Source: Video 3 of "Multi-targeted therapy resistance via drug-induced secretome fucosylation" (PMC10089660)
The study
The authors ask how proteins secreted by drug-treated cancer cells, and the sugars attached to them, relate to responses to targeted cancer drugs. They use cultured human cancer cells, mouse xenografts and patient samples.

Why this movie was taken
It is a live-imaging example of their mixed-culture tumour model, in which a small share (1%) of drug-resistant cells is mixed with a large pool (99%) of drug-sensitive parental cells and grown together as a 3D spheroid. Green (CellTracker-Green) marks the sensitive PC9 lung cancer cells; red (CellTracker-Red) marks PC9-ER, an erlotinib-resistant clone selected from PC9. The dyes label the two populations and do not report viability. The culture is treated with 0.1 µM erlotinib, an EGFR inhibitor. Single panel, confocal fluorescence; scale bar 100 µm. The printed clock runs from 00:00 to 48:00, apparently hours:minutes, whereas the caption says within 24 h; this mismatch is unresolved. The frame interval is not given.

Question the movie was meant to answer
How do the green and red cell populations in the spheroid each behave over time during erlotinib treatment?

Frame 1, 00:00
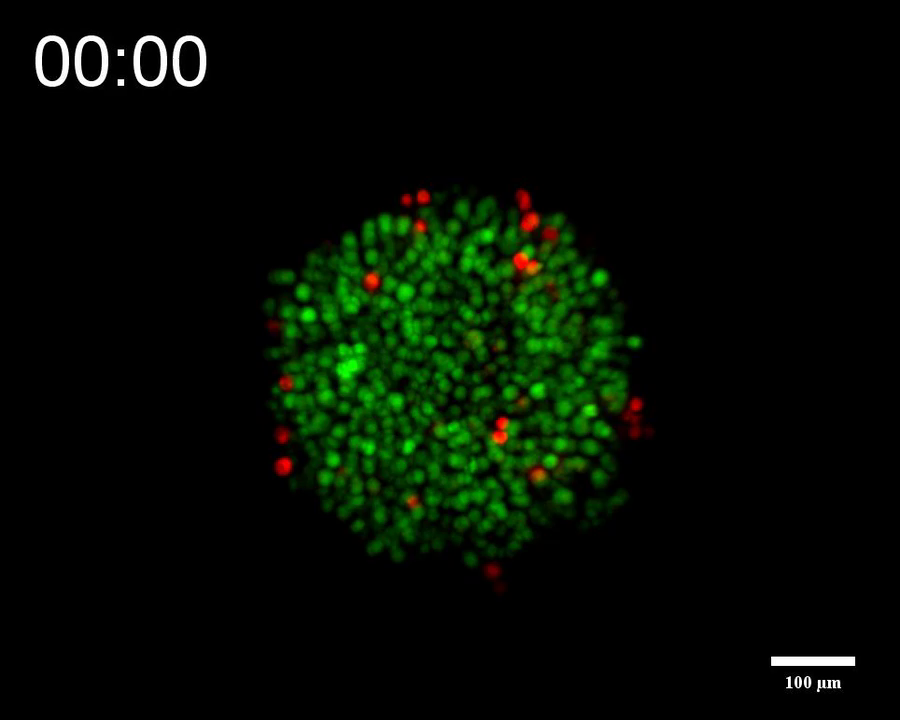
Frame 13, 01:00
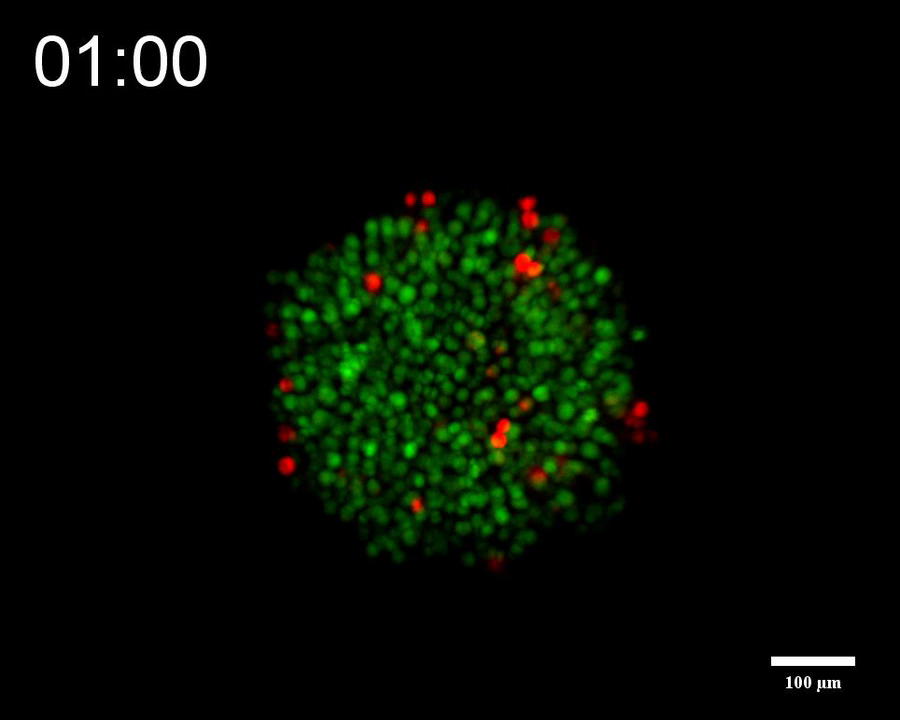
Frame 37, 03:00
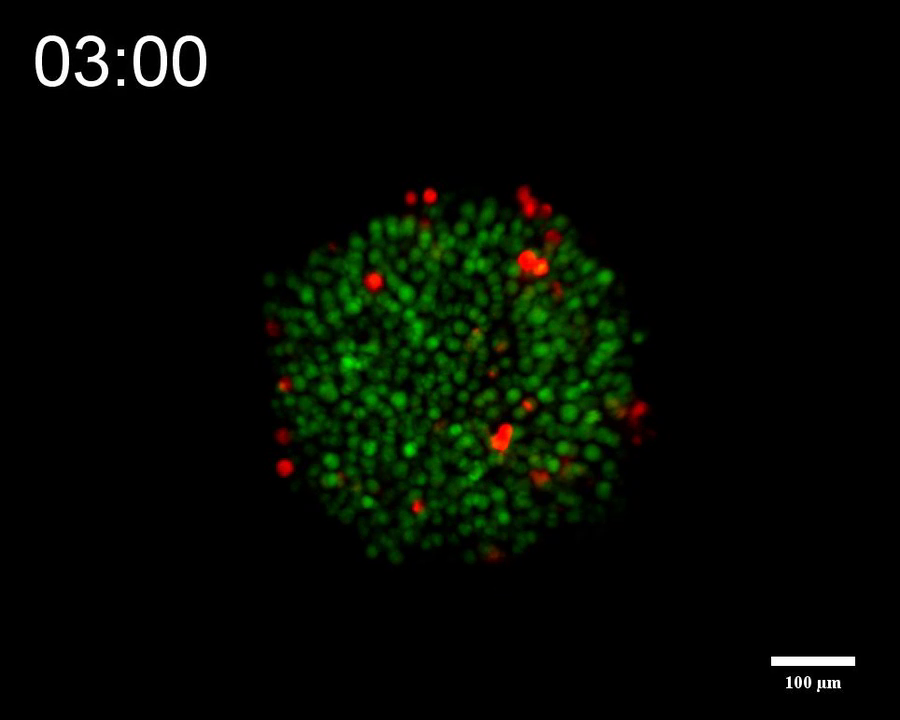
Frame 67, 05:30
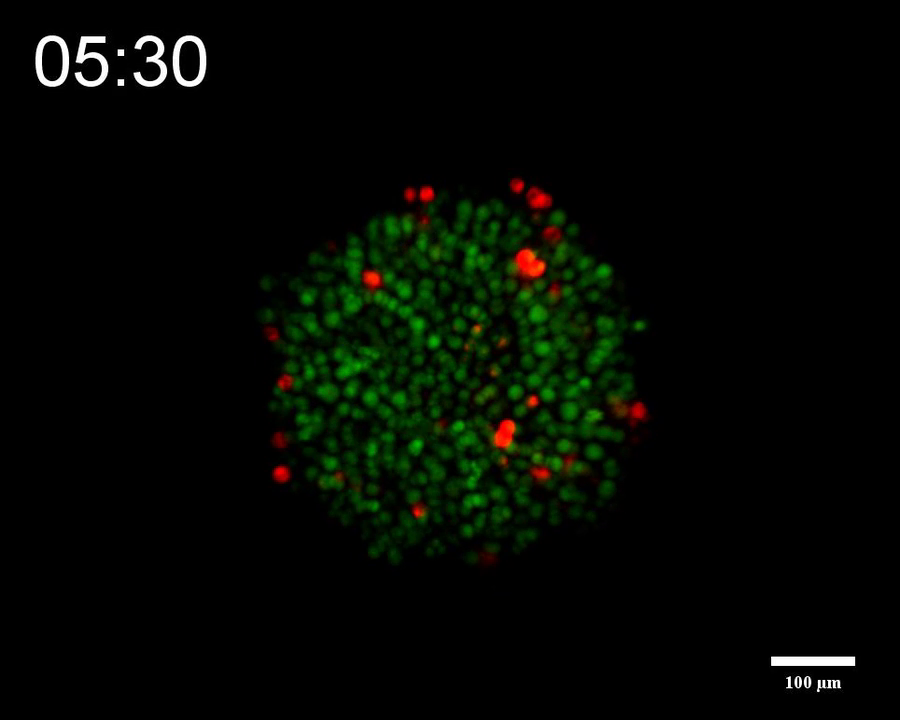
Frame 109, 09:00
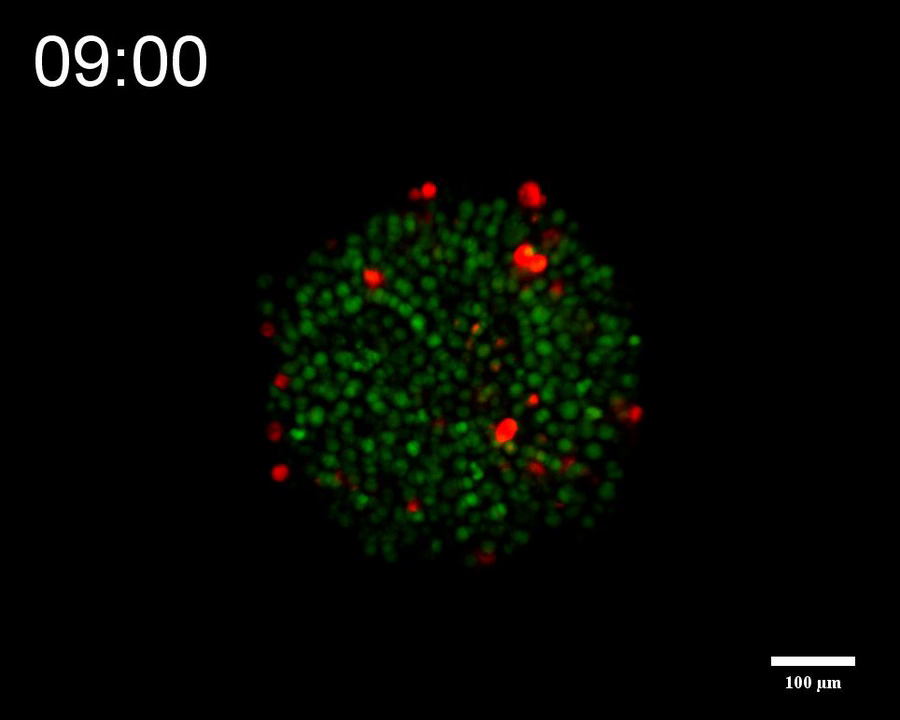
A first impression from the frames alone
PC9 signal loss is not one exponential: a fast first hour, a slower phase, then renewed steepening after about 25:00. Seen, from the measured fractions in the notes: about 16% is lost in the first hour, then the proportional hourly loss is smaller up to about 25:00, when the signal is 17% of its start. It then rises modestly, with 10% left at 31:00, 6% at 37:00 and 2-3% at 48:00. The number of resolvable PC9 bodies also begins to fall between 25:00 and 31:00. Inference: bleaching or early dye loss could dominate at first, with a real drug-induced loss starting on the second day, which is when apoptosis would be plausible. The late steepening is small and could be made by black-level clipping.

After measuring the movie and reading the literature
Late speed-up in dye loss mostly fits clipping
In one drug-treated spheroid the green dye of the sensitive cells fades fast in the first hour, then slower, then seemingly faster on the second day; a black level set slightly too high could make most of that late speed-up in the total signal, but a smaller speed-up in the brightest cells remains unexplained.

The question is whether sensitive PC9 cells in one erlotinib-treated spheroid lose green dye in distinct phases, and whether the last phase marks drug-induced loss.

Two tests the reading needs cannot be run: there are no raw data to fix the black level, and no untreated spheroid under the same illumination. A third, following individual bodies, came out partly against clipping as the full answer.

What is seen. Green falls to 84% in the first clock hour, 17% at 25 h and 2.5% at 48 h. The hourly loss is 0.18, then about 0.06 from 6 to 20 h, then climbs to 0.095. The climb exceeds sampling noise (0.022, interval 0.014 to 0.032) and is gradual from about 20 h.

The total signal is fragile. Background is exactly zero and zero pixels in the mask grow from 14% to 70%. Adding back one grey level of 255 makes the rate nearly constant from 6 to 48 h. In fixed blocks, 120 of 175 fade faster late; after adding three levels, 86 of 175 do. A one-rate model with a small cut can be fitted to the whole curve, but fitted to the first 20 h alone it calls for no cut and overshoots late.

Individual bodies are less fragile. Of 115 followed, 77 fade faster late as displayed and 71 after adding three levels, 67 after five. The brightest 1% of pixels also slows at 10-20 h and speeds up later, almost regardless of offset. Yet of 33 bodies chosen for brightness at 3 h, only 18 are faster late, 15 after three levels. Simulated data with a 40% late rise fit the totals as well as those without it, and body counts mostly less well. So most of the steepening of the total may be clipping, while a smaller real acceleration in some bodies is not excluded; its cause is untested.

The fast first hour survives every offset tried, and red does not fall with it. Bleaching, unbound dye and settling are not separated. Video 2, the one comparable movie, has no separate first hour and is too noisy to show or exclude late steepening.

The paper plots a green curve for H1993 with an abrupt first fall, none for PC9. At 72 h its PC9 spheroids look dimmer with erlotinib than with DMSO, and caspases are modestly raised by day 2: drug-linked loss is plausible, but this movie does not time it. That such curves depend on the background value is known.

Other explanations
1. Real acceleration on the second day, whether drug-induced or not, beyond clipping (about 30%). For: points (c)-(e); a 40% rise after 25 h fits totals as well (rms log error 0.042 vs 0.044); PC9 caspases rise modestly by day 2; parental PC9 spheroids look dimmer in green with erlotinib than with DMSO at 72 h. Against: not needed for block data; in the best joint fit its body counts are worse at threshold 10 (162, 114, 63, 27, 20 vs observed 214, 161, 110, 67, 41) and at threshold 3 through 43 h (207, 183, 140, 100 vs observed 239, 203, 168, 123), but better at 48 h (70 vs observed 72; no-rise 106). Bodies at equal brightness are mixed: 40-70 levels 0.056-0.062 before 24 h, 0.034-0.043 after; 20-40 falls to 0.048-0.049 and returns to 0.059-0.064; 10-20 rises from 0.064-0.066 to 0.085-0.091. The positive control shows this test is weak.
2. Mid-movie brightening of some bodies (rounding, moving into the plane) that makes 10-20 h look slow (about 5%): top 1% of pixels slowest then; untested.
3. Focus or laser change (about 5%): the largest drops (31.5, 41, 47 h) are not matched in red; step correlation -0.12, p 0.26. Depth bands show no consistent late order.
First hour: 0.158-0.172 /h for offsets 0-4; red displayed signal rises about 7%, arguing against a common lamp drop. Three of four depth bands show 0.16-0.19, the small deepest one 0.081. Bleaching, unbound dye or settling (contrast rises over 0-3 h) are not separated.

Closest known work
Nearest: PMC7871415 (passages read): bleach correction depends heavily on the background value, and bleaching can be double exponential. Same: offset and curve shape confounded; differs: a method note without clipping, spheroids or drug. PMC6593614 (passages read): CellTracker Green fell 69% in 7 days in undrugged stem cells; same dye, slower, not continuously imaged. PMC6271172: only the search opening seen. Source PMC10089660 (passages read): H1993 curve with a fast first fall. Left as new: only the measured curve of this one PC9 movie and the warning that its late phase depends on the offset; no biological finding.

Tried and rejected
Whole-frame fits in a check were dropped because the scale bar entered the crop. Nearest-neighbour tracking kept 8 bodies over 48 h; their medians do steepen (0.042 at 25-31 h to 0.090 at 43-48 h) but are too few. Regression for the offset was unstable (c 21 to 135). Quantile plots have negative intercepts (-3 to -39), which clipping or unequal cell rates could both give. Binning bodies by 20 h brightness is biased by selection, so unbinned counts are used. The first cell-wise simulation gave no output; rerun in a check.

